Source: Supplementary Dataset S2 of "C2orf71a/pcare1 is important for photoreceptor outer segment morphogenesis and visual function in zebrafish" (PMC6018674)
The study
The authors use CRISPR/Cas9 to make a stable pcare1 mutant line (29-bp deletion in exon 1) and compare mutant and wild-type fish in retinal structure and vision. pcare1 is a zebrafish counterpart of human PCARE (C2orf71), a retinal disease gene.

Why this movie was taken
It appears to be a recording from the optokinetic response assay. A 5-day-old larva is held upright in 3% methylcellulose in a small Petri dish inside a drum lined with alternating black and white vertical stripes, and viewed through a stereomicroscope above the drum. The stated protocol is 30 s counterclockwise rotation, 10 s rest, 30 s clockwise rotation; this clip is longer, and when rotation starts and stops in it is not given. One larva, one panel, ordinary light, no fluorescent marker. Genotype is not stated: wild-type or pcare1 mutant. The printed clock, read as h:min:s, runs from 0 to 2 min 51 s; many frames are repeats. No scale bar.

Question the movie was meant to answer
Does this larva move its eyes while the stripes rotate and, if so, how often and in which direction?

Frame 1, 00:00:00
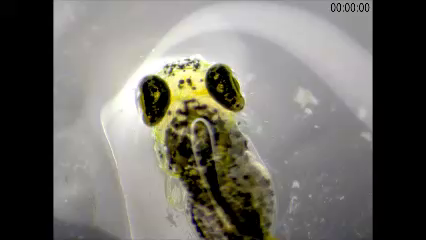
This is a 5-day-old zebrafish larva, seen from above, whose visual reflex is about to be tested while methylcellulose restrains its body. Its large eyes sit on either side of the head, dark with melanin in the pigment epithelium behind the retina and flecked with what are probably reflective iridophores. In zebrafish generally, cones detect passing stripes and signal through bipolar cells to retinal ganglion cells. Their axons cross to the opposite side of the brain, where pretectal circuits compute motion direction and drive the eye-muscle motor neurons. Both eyes then follow the stripes slowly and snap back in a fast saccade, which keeps the image steady on the retina.

The assay therefore tests the whole loop from photoreceptor to muscle. Mammalian PCARE helps build the outer-segment discs that hold the light-sensing pigment, so losing pcare1 could weaken the input. Weak tracking alone would not separate a retinal fault from a brain or muscle fault, and this fish's genotype is not given.

At time zero both eyes look intact and well pigmented, and their front ends tilt modestly toward the midline by roughly similar amounts. That suggests no strong shared deviation to one side, but one frame cannot show whether the eyes are resting or mid-movement. The stripes are outside the view.

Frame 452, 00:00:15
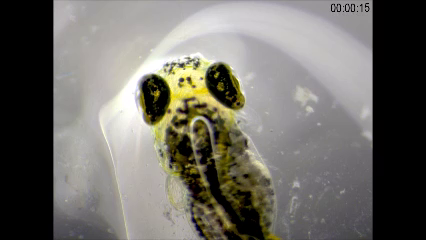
The larva rests at first, then begins to turn its left eye. For about 12 s both eyes hold their modest inward tilt, easing inward by no more than about 1 degree each, while the head drifts slowly with the surrounding gel. The similar angles of the opening frame were therefore a resting posture. In zebrafish generally, the eye muscles hold such a posture through steady motor neuron firing, supported by hindbrain circuits that store eye position.

From about 0:12 the front of the left eye swings outward, roughly 2 degrees by 0:15, relative to a head that does not rotate. That is a slow leftward turn, counterclockwise from above if the view is not mirrored, and would be made by the left lateral rectus. The right eye does not follow. A faint regular flicker of the light begins at about the same moment and is probably the turning drum, so this may be the slow phase of the reflex starting. The protocol's first rotation is counterclockwise, which fits. No saccade is evident in the quiet period.

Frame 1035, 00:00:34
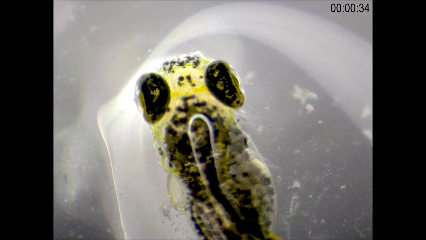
The larva carries its left eye a little further leftward and then stalls. By about 0:23 that eye has turned some 4.5 degrees since 0:12, at no more than about 0.6 degrees per second, and it then stays within half a degree of that angle. The right eye hardly moves, so the response is almost one-eyed; zebrafish eyes are less tightly yoked than once thought (PMC8233042).

The drum is probably turning throughout: the flicker of the light persists and small jolts shake fish, gel and dish together about every 7.5 s. The motion signal is therefore available, and this fish answers it weakly. A vigorous reflex would sweep the eyes and reset them with saccades every few seconds, as another larva filmed in the same set-up does, and no reset occurs here. One guess for the stall is that a weak following drive is balanced by the hindbrain's leaky position store, which pulls the eye back toward rest. Weak motion input and weak motor drive could both produce this, so the photoreceptors cannot be singled out.

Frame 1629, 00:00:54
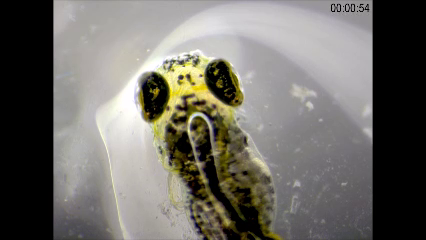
The larva releases its left eye and then starts to turn both eyes the other way. The left eye keeps its leftward angle until about 0:41, when the flicker that marks the drum dies away, and it then returns about 3 degrees toward rest over the next 9 s. The timing suggests that moving stripes had been holding the eye out and that a leaky position store lets it slide home once they stop. The larval zebrafish integrator is known to be leaky, with eyes recentring over seconds in the dark (PMC5050213); still stripes in view could slow the return.

From about 0:51 the flicker resumes and both eyes turn slowly rightward, clockwise from above, the right eye by about 1.5 degrees and the left by nearly 1 by 0:54. The protocol's second rotation is clockwise after a 10 s rest, so this is probably following again, now with both eyes. The right eye's lateral rectus and the left eye's medial rectus would drive it. Because the larva answers both directions, its motion pathway is weak but not silent.

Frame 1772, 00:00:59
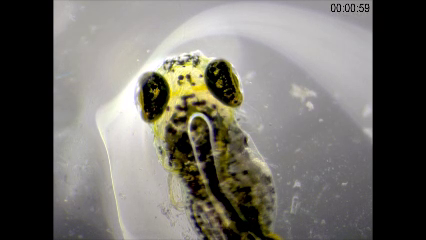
The larva keeps turning both eyes slowly to its right. Over these 5 s the left eye adds a little over 1 degree and the right nearly 2, at about 0.3 to 0.4 degrees per second, while the head keeps its heading. The two eyes now move together at similar speed, as expected when the abducens nucleus drives the right lateral rectus and, through internuclear neurons, the left medial rectus.

The movement is smooth and no saccade interrupts it. At this speed the eyes have travelled only a few degrees, so a reset would not yet be needed; the lack of one does not show that saccade circuits fail. The drum's flicker continues, so this is best read as a genuine but feeble slow phase. Another larva in the same set-up moves its eyes at about 4 degrees per second during the matching turn, roughly ten times faster, so little of the stripe motion is being cancelled on this retina.

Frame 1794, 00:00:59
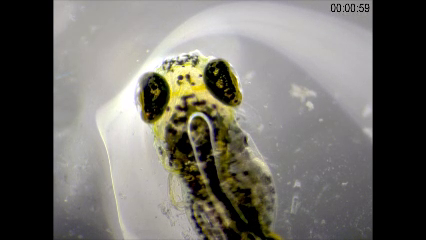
The larva twitches and its eyes flick inward together. Within about 0.3 s the front of the head swings nearly 2 degrees to the fish's left while the trunk shifts to its right, and debris away from the body hardly moves. Head and trunk going opposite ways means the body bends, so this is almost certainly muscle contraction and not gel yielding.

The eyes move in the head at the same moment: the left turns nasally by about 3.5 degrees and the right by about 1.5, both toward the midline. Opposite rotations of the two eyes make this neither an optokinetic reset nor ordinary following. Larval zebrafish make miniature convergent saccades whose extra vergence decays quickly, and their saccades usually accompany swim bouts (PMC7618497), so an attempted swim with such a flick is a reasonable guess. By the end of this brief interval the head has already swung about halfway back. The medial recti can clearly be driven fast, and the larva is not inert, so low arousal or a failed motor periphery is a poorer explanation for its weak following.

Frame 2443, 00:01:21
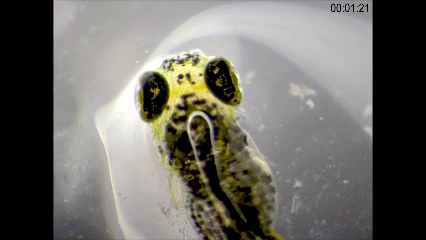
The larva recovers from the twitch and goes on following weakly to its right. The right eye relaxes outward within about 2 s and both eyes then creep rightward, by a degree or less, before settling. Since the drum restarted at about 0:51 each eye has turned roughly 4 to 5 degrees clockwise, part of the left eye's share having come with the twitches.

A second, smaller twitch comes at about 1:14: the head again jerks slightly left and both eyes again flick toward the midline by a little over 1 degree each. The repeat makes a motor event more likely than gel slippage, and probably reflects restrained swim attempts. Neither flick recentres the eyes as an optokinetic reset would.

The flicker now crosses the dish in the reverse pattern from the first turn, so the drum has probably changed direction as the protocol says, and it stops at about 1:20. The eyes sit near a plateau for most of this time, as the left eye did in the first turn, again as if a small drive were balanced by leak in the position store.

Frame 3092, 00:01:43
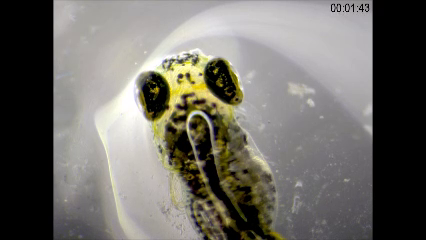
The larva lets both eyes slide back and then makes its fastest following movement so far. After the drum's flicker stops at about 1:20, the right eye returns by about 2.5 degrees and the left by about 1.5, as the left eye did after the first turn. Twice now the eyes have drifted home during a pause, which fits a leaky position store released from visual drive.

At about 1:31 a slower flicker begins, with jolts now near 12 s apart, so the drum probably turns more slowly. The left eye at once swings leftward, about 8 degrees by 1:43 at roughly 0.8 degrees per second, its front moving outward. The right eye turns the same way by less than 1 degree. This is counterclockwise from above and probably true slow-phase following. The leftward response is again nearly confined to the left eye. It may be that the right eye, already the more inward-turned, has little room to turn further nasally, or that outward movements are easier for this fish. No reset interrupts the sweep.

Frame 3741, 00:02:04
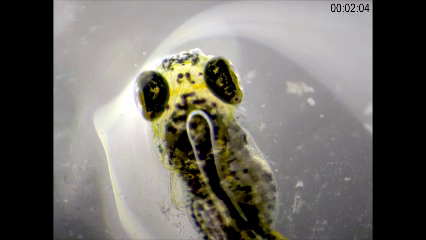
The larva ends its leftward sweep with a tiny reset and cannot keep following. At about 1:45 the left eye, at its most outward angle, jumps back about 1 degree within 0.3 s while the head stays still. The right eye may shift the same way, but at the limit of what can be trusted. The direction is right for an optokinetic fast phase, yet the jump recovers only about a tenth of the sweep; another larva in the same set-up resets by 10 to 20 degrees.

The eye then glides back another 1.5 degrees by 1:56 although the drum's flicker continues, and pauses there until the drum stops at about 2:00. It then returns faster, gaining another degree toward rest by 2:04. Following therefore starts well and fades within the turn. Fading drive, from motion adaptation or weak retinal input, together with a leaky position store is the simplest guess. The right eye stays within a degree throughout, so the response remains almost one-eyed.

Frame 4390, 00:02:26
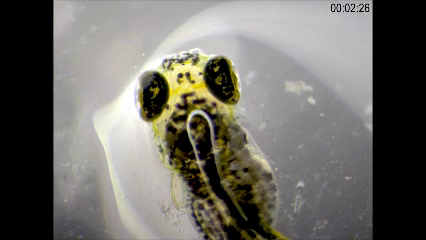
The larva completes its return to rest and then follows the stripes to its right with both eyes. By about 2:12 the left eye is back near its starting angle, the third return seen during a pause in the drum. Then the slow flicker resumes and both eyes turn clockwise together: by 2:26 the right has moved about 6 degrees and the left about 5, each near 0.4 degrees per second. The head does not rotate, so the eye muscles do the work, the right lateral rectus with the left medial rectus.

The onset fits a drum restart after the protocol's pause, and the direction matches the clockwise half of the cycle. That makes spontaneous drift an unlikely explanation: the eyes have now moved with the probable stripe direction in all four turns. As in the earlier clockwise turn, both eyes take part, whereas counterclockwise turns moved mainly the left. The following remains several times slower than in another larva under the same drum, about 3 degrees per second at this stage, and no resetting saccade appears.

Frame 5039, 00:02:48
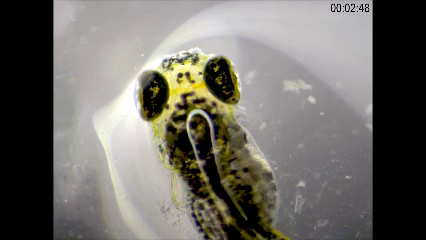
The larva reaches its largest rightward deviation and then lets both eyes slide back. The right eye keeps turning until about 2:38, ending roughly 10 degrees from where this turn began. The left eye nearly stops after about 2:27, some 6 degrees from its own starting point. The right eye's lateral rectus therefore goes on pulling while the left eye's medial rectus has reached a plateau.

The drum's flicker fades at about 2:40 and the eyes reverse at once: by 2:48 the right has fallen back more than 4 degrees and the left nearly 2. This is the fourth return after a drum stop, so the eyes were being held out by visual drive and not by a perfect position store. The hindbrain integrator appears to leak, as it does in normal larvae (PMC5050213), so the leak alone does not mark this fish as abnormal.

No reset occurred even at this eccentric angle. Another larva in the same set-up made about half a dozen in the matching turn. The slow phase works feebly, and this fish rarely turns far enough to call for a fast one.

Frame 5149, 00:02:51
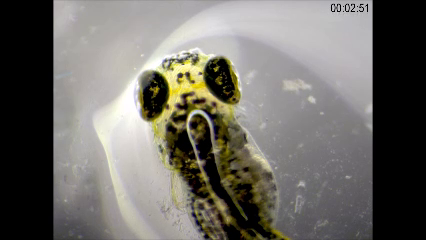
The larva ends the recording with both eyes still creeping back toward rest. Over these last 3 s each moves only a fraction of a degree, a slower tail of the return that began when the drum stopped at about 2:40. Neither is fully home: the right eye remains about 5 to 6 degrees and the left about 4 degrees to the right of their resting angles. A return that starts fast and then slows is what a leaky position store would give. The trunk stays quiet.

Over the whole clip, this fish turned its eyes with the probable stripe direction in all four drum turns, left, right, left, right, and drifted back in every pause. Its optokinetic reflex is therefore present but weak and slow, with one tiny reset. Some signal must pass from photoreceptors through the pretectum to the eye muscles, so the larva is not blind. Weak photoreceptor input, poor motion processing or a weak eye-movement drive could each limit the response. Retinal electrical recordings and genotyped siblings would be needed to choose.

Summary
In zebrafish, the optokinetic reflex runs from cones through bipolar and retinal ganglion cells to the pretectum, which computes stripe direction and drives the eye-muscle motor neurons. The eyes follow slowly, then reset with a fast saccade. Mammalian PCARE helps build photoreceptor outer-segment discs, so losing pcare1 could weaken this loop at its input.

This larva follows the stripes, but weakly. The drum is out of view, yet it betrays itself by a faint flicker of the light and small jolts of the whole field. These mark four turns, at about 0:12-0:41, 0:51-1:20, 1:31-2:00 and 2:12-2:40, and the flicker pattern reverses within each pair of turns. In the first turn the left eye moves about 4.5 degrees leftward; in the second both eyes turn 4 to 5 degrees rightward; in the third the left eye moves about 8 degrees leftward; in the fourth the right eye moves about 10 and the left about 6 degrees rightward. After each stop, the eyes that moved drift back toward rest. At 0:59 and 1:14 the body twitches and both eyes flick toward the midline.

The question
Yes, the larva moves its eyes: four slow sweeps, one per drum turn, in the order left, right, left, right (counterclockwise first, seen from above, if the view is not mirrored). The order matches the protocol, which starts counterclockwise. The sweeps run at about 0.3 to 0.8 degrees per second. Only one reset-like jump is seen, about 1 degree in the left eye at 1:45, plus the two inward flicks that accompany twitches. Another larva filmed in the same set-up (genotype also not given) sweeps at 2.5 to 4 degrees per second and makes about 19 resets, most of 10 to 20 degrees. Here the reflex is present but several-fold weaker. The eyes were checked about three times a second, so only a flick and return shorter than that could be missed. Drum timing and direction are inferred, and changes within a turn are more certain than slow offsets across the clip. The frames cannot establish the cause or the genotype.

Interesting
First, the eyes stall at a few degrees while the drum still turns, then slide back when it stops. A weak visual drive balanced against a leaky hindbrain position store would do this; the integrator of normal larvae is leaky too (PMC5050213). I am confident of the pattern and moderately so of the explanation. Stopping the stripes in light or in darkness, with calcium imaging of the integrator, would test it.

Second, leftward stripes move almost only the left eye, whereas rightward stripes move both. The right eye starts the more inward-turned and may have little nasal range, or one eye may supply a weaker signal; zebrafish eyes are only loosely yoked (PMC8233042). Confidence in the asymmetry is high and in its cause low. Showing stripes to one eye at a time would separate these.

Third, the twitches come with quick convergence of both eyes, resembling the miniature convergent saccades of larval zebrafish (PMC7618497). If so, fast drive to the medial recti works, and the scarcity of resets reflects eyes that rarely travel far enough to need one. Confidence is moderate, because each flick is caught in only a few frames. High-speed recording, with electroretinograms of genotyped siblings, would help separate motor from retinal limits.

